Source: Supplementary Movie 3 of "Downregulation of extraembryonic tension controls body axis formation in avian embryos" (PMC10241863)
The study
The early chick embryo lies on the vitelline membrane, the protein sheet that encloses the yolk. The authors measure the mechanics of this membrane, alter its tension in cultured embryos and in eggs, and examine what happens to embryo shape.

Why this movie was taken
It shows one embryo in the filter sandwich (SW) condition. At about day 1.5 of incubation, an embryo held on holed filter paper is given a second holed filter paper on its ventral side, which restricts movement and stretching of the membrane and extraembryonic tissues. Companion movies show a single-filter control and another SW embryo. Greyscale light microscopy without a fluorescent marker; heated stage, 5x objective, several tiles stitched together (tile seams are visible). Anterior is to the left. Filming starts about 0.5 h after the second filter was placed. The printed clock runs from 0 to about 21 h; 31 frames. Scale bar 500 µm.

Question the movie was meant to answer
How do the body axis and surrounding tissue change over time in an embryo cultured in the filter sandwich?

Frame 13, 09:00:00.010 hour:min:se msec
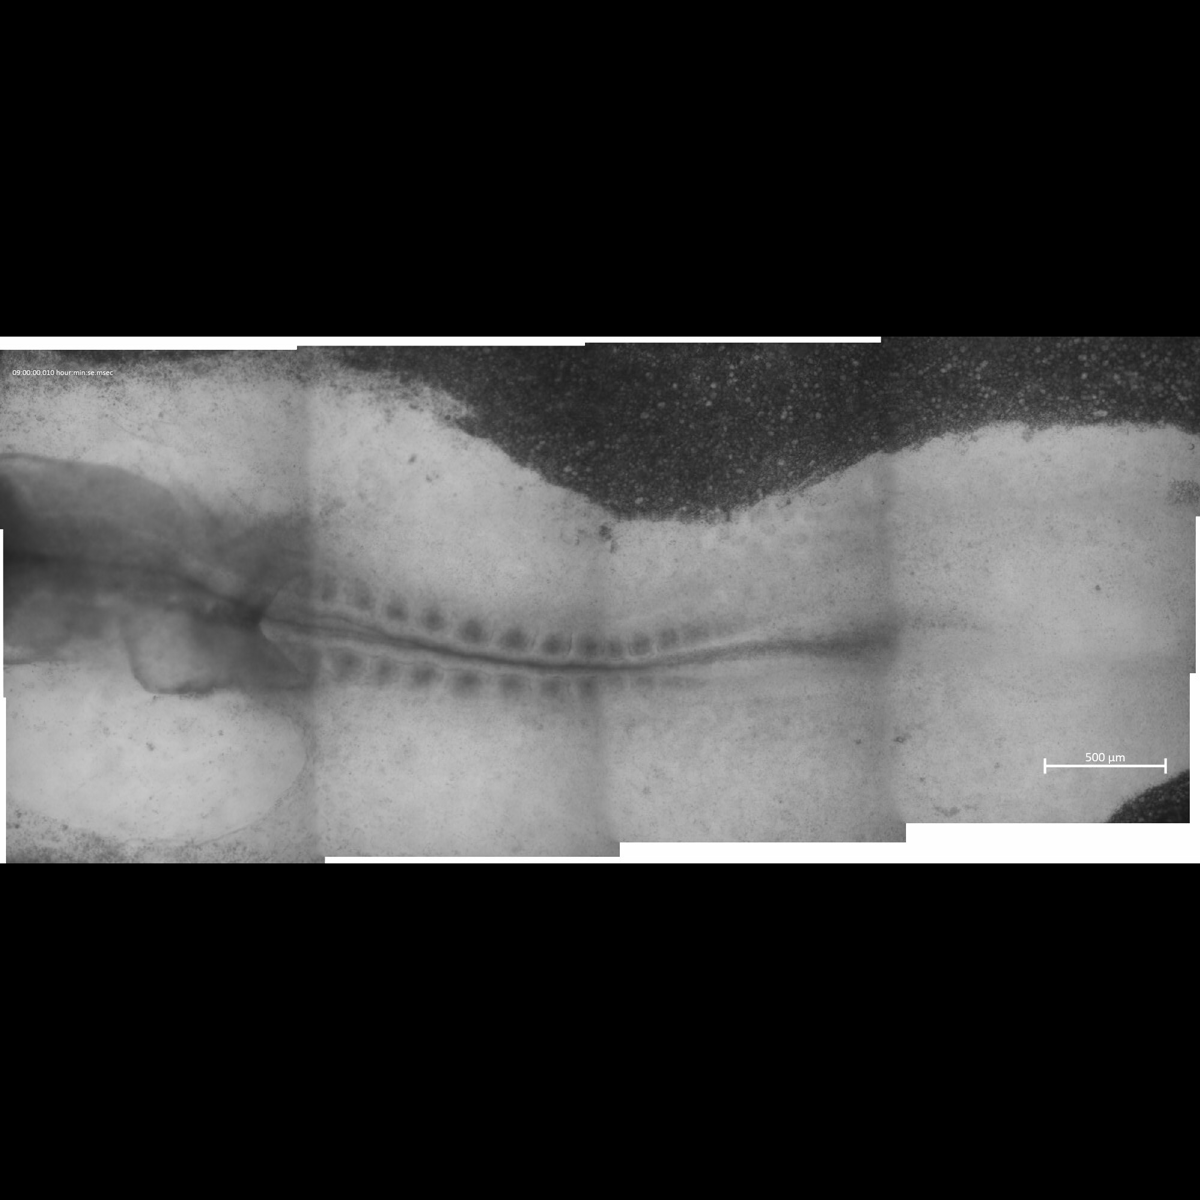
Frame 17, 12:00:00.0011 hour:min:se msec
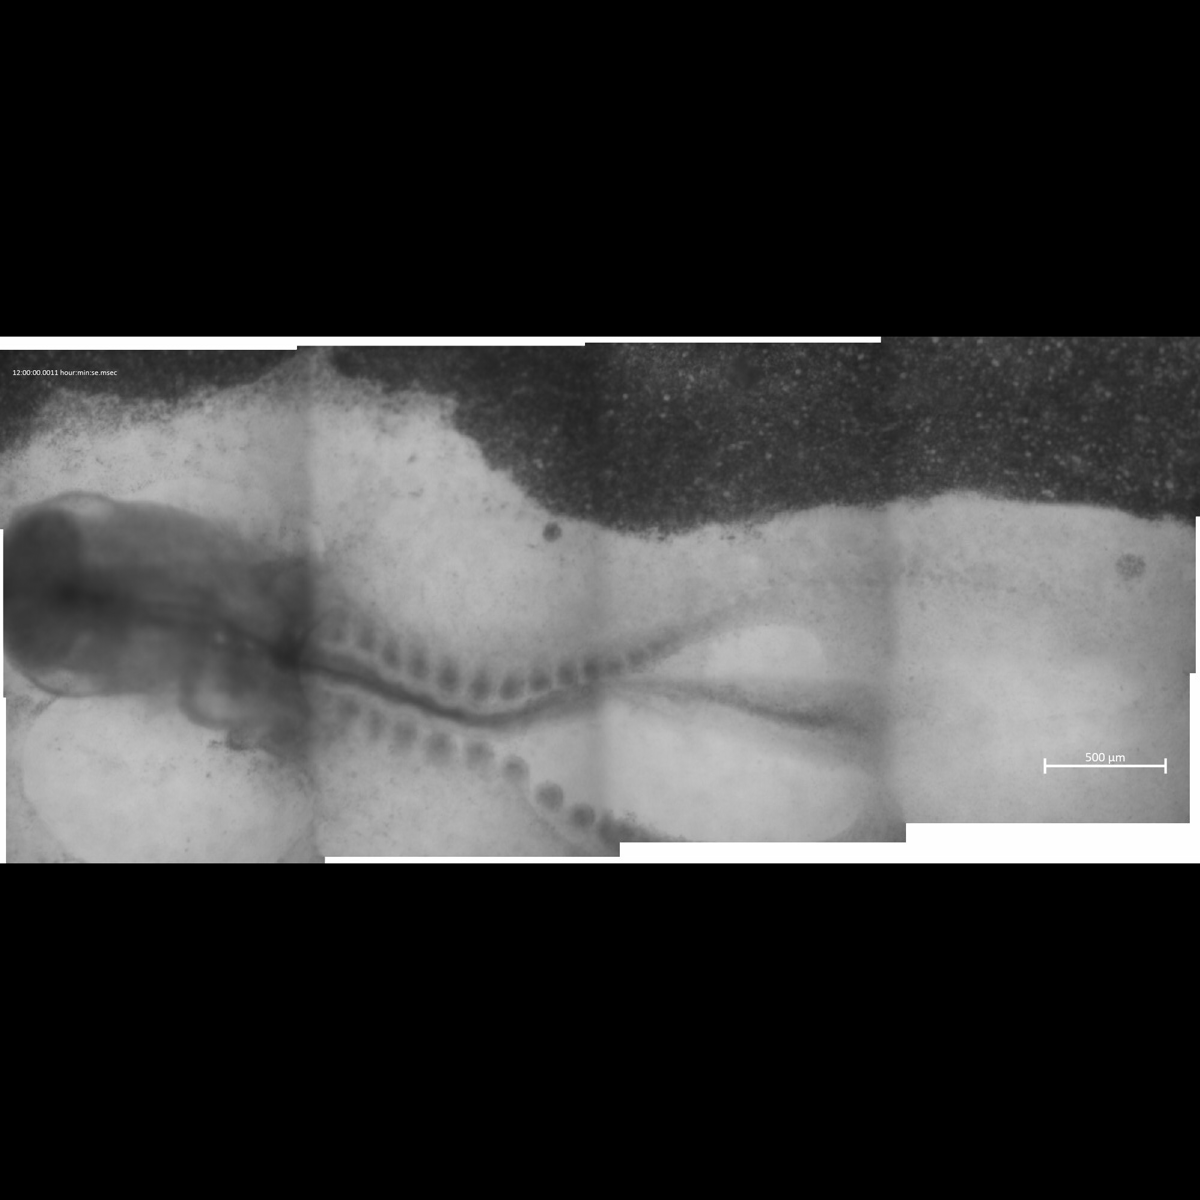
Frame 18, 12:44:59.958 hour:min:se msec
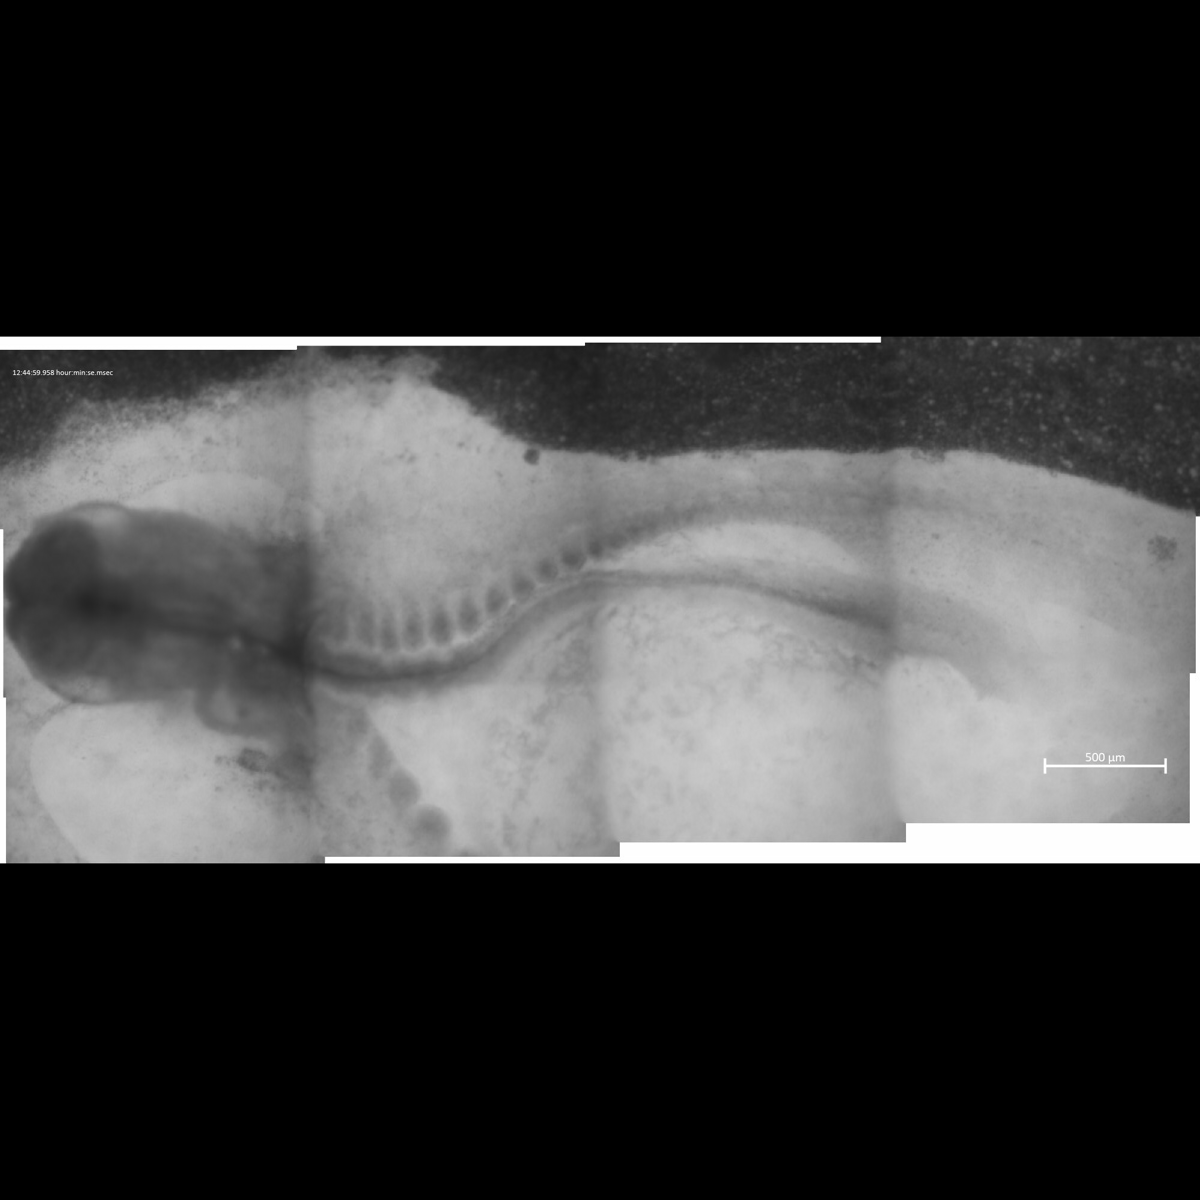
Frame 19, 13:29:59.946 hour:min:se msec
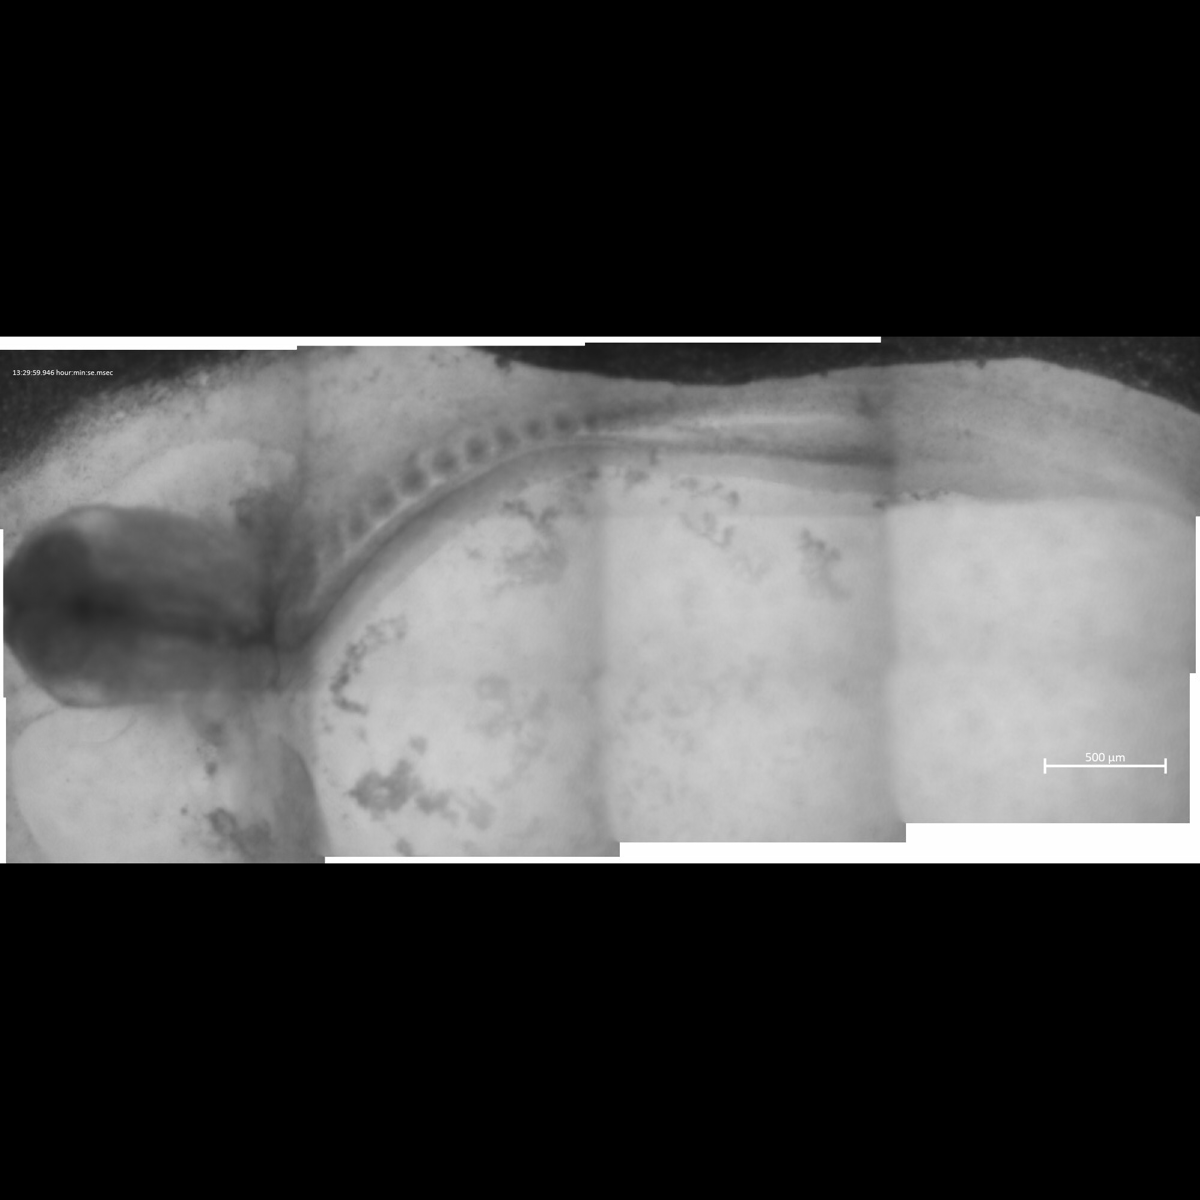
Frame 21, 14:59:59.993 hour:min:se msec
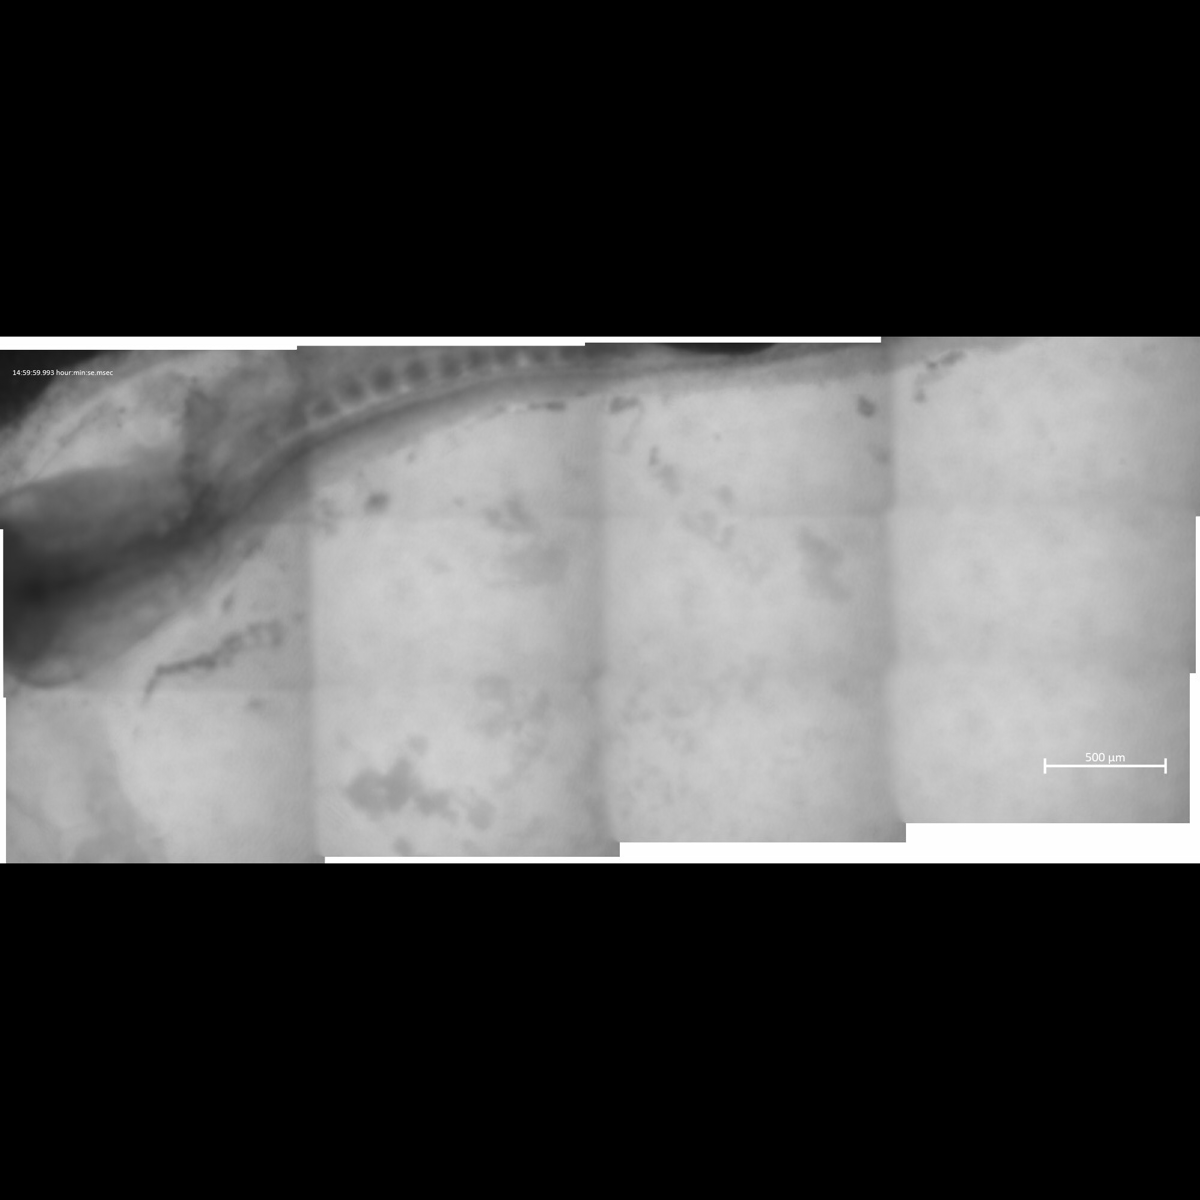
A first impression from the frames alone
Paired gaps start at one axial level, near the segmented-to-unsegmented transition. Frames: slivers open on both sides of the midline at almost the same time and level, just behind the compact somites. Only later does one side outgrow the other. The trunk midline ahead of this level has changed from two parallel lines to a narrower dark line, so the neural tissue there may be closed. Inference: the weak point may be where an open neural plate and unsegmented mesoderm meet the stiffer closed-tube and somite region. A one-sided pull alone does not obviously predict a bilateral start. The darker line also changes near a tile seam, so its end point is uncertain.

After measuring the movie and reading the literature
One stretched embryo tears on both sides
In one chick embryo cultured between two filters, two unequal tears opened beside the midline behind the last body segments, one 45 to 90 minutes before the other, in a region the authors had already named as a site of rupture.

What could not be tested comes first. There are no sections, no markers for the neuropore, no tension reading for this embryo and no second ruptured movie. The pattern is seen in 1 of 1 ruptured embryo filmed; neither of 2 companion movies ruptures.

The tears are real. Using late empty frames as a blank, the lower gap is essentially a hole at frame 15 (T 0.96); the upper still holds tissue there (0.90) and clears over frames 16-17. The lower side leads by one or two frames at every threshold tried. At frame 15 it is five times larger, and the upper is centred about 210 µm further back. So the gaps are close in time and overlap in level, but are unequal from the start, which weakens the first reader's symmetrical description. At frame 14 both sides show only pale slits with tissue remaining. They lie near normal pale grooves that the control also has, but on the lower side the groove had faded just before, and that slit sits at a tile overlap, so continuity with the groove is uncertain.

The site behind the last somites is confirmed by eye. The link to neural tube closure cannot be judged: the dark midline ends at a tile seam in frames 14-15 and runs past it earlier. The midline strand stays continuous, and the lower tear advances forward beside formed somites, which remain as a chain on the outer flap.

My best reading is that sideways tension opened the region between axial and unsegmented paraxial tissue on both sides. The cause and exact plane are inferred. The second filter holds both flanks, so two-sided failure is not surprising. A one-sided tear followed by bending remains a serious rival. The upper gap later narrows in its front part (about 185-225 to 74-115 µm), but not at frame 18 and not at the rear, so I do not claim that one tear relieves the other.

The paper already reports, citing this movie, that ruptures begin in the posterior midline or posterior paraxial mesoderm, blames weak cell coupling, and says anterior tissues do not initiate rupture. Its two still examples show a single hole. In zebrafish, loss of fibronectin adhesion causes detachment at this boundary. What is left is descriptive detail from one embryo: the unequal paired start, the offset, and the path beside intact somites.

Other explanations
These overlap, so the figures do not sum to one.
1) The junction of open neural plate and closed tube sets the weak point (the reader's idea): about 10%, untested. For: the gaps lie behind the somites, and the paper reports open posterior neural tubes in sandwich embryos. Against: the apparent closure point is a seam effect, and the cleft runs beside an unbroken midline strand.
2) Failure within the medial edge of the soft mesoderm rather than at its boundary with the neural tissue: about 35%. For: the paper's wording, and low mesoderm density in its sections. Against: mesoderm and somites stay as a strip on the outer edge. Projection cannot decide.
3) Fluid spaces in intact tissue: under 5% for the holes of frames 16-18 (T near 1, flap separates); open for the frame 14 slits.
4) Tile or focus artefact: under 5% for the holes. It explains the end of the dark line and may contribute to the frame 14 lower slit and the flat edge of the upper gap near y 680.
5) One-sided tear, with the upper gap following from bending of the axis: about 25%. For: the lower side leads at every threshold, is five times larger at frame 15, and the gaps are offset by about 210 µm. Against: both slits are visible at frame 14, before either side perforates.

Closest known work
NEAREST: PMC10241863 (source; opened, passages). Same embryo and same rupture; the site is named as posterior midline or posterior paraxial mesoderm and explained by mechanical weakness. Left as new, in 1 embryo: the unequal paired start, the offset, and the path beside intact somites.
PMC7108867 (Guillon 2020, zebrafish; opened, passages): fibronectin joins neural tube and paraxial mesoderm; integrin or fibronectin mutants show local detachment and asymmetry. Same boundary; loss of adhesion in fish, not stretch in chick.
PMC11466625 (2024, chick; opened, passages): graded transition from stiffer, elastic to softer, plastic tissue along the axis. No rupture in the passages read.
PMC13680966 (chick CLDN3; opened, passages): raised tension in non-neural ectoderm with neural tube defects; no such clefts in the passages read.
PMC12633790 (mesoderm solidification; not opened, search abstract only).

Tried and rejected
Midline tracing worked for frames 7-13 but jumped onto somites from frame 14; its frame 14-16 numbers were discarded. Automatic seam detection was weak near y 680; that seam is judged from straight edges and a small step at y 685 in the left columns. Gap width at frame 20 failed because the tissue had left the window. I considered claiming that the lower tear unloads and closes the upper gap; rejected as a finding, because narrowing is absent at frame 18, limited to the front part at frame 19, and measured in fixed columns. Using the end of the dark line as the closure point was rejected because it sits on a seam. Neuropore position could not be measured; somite positions were read by eye.

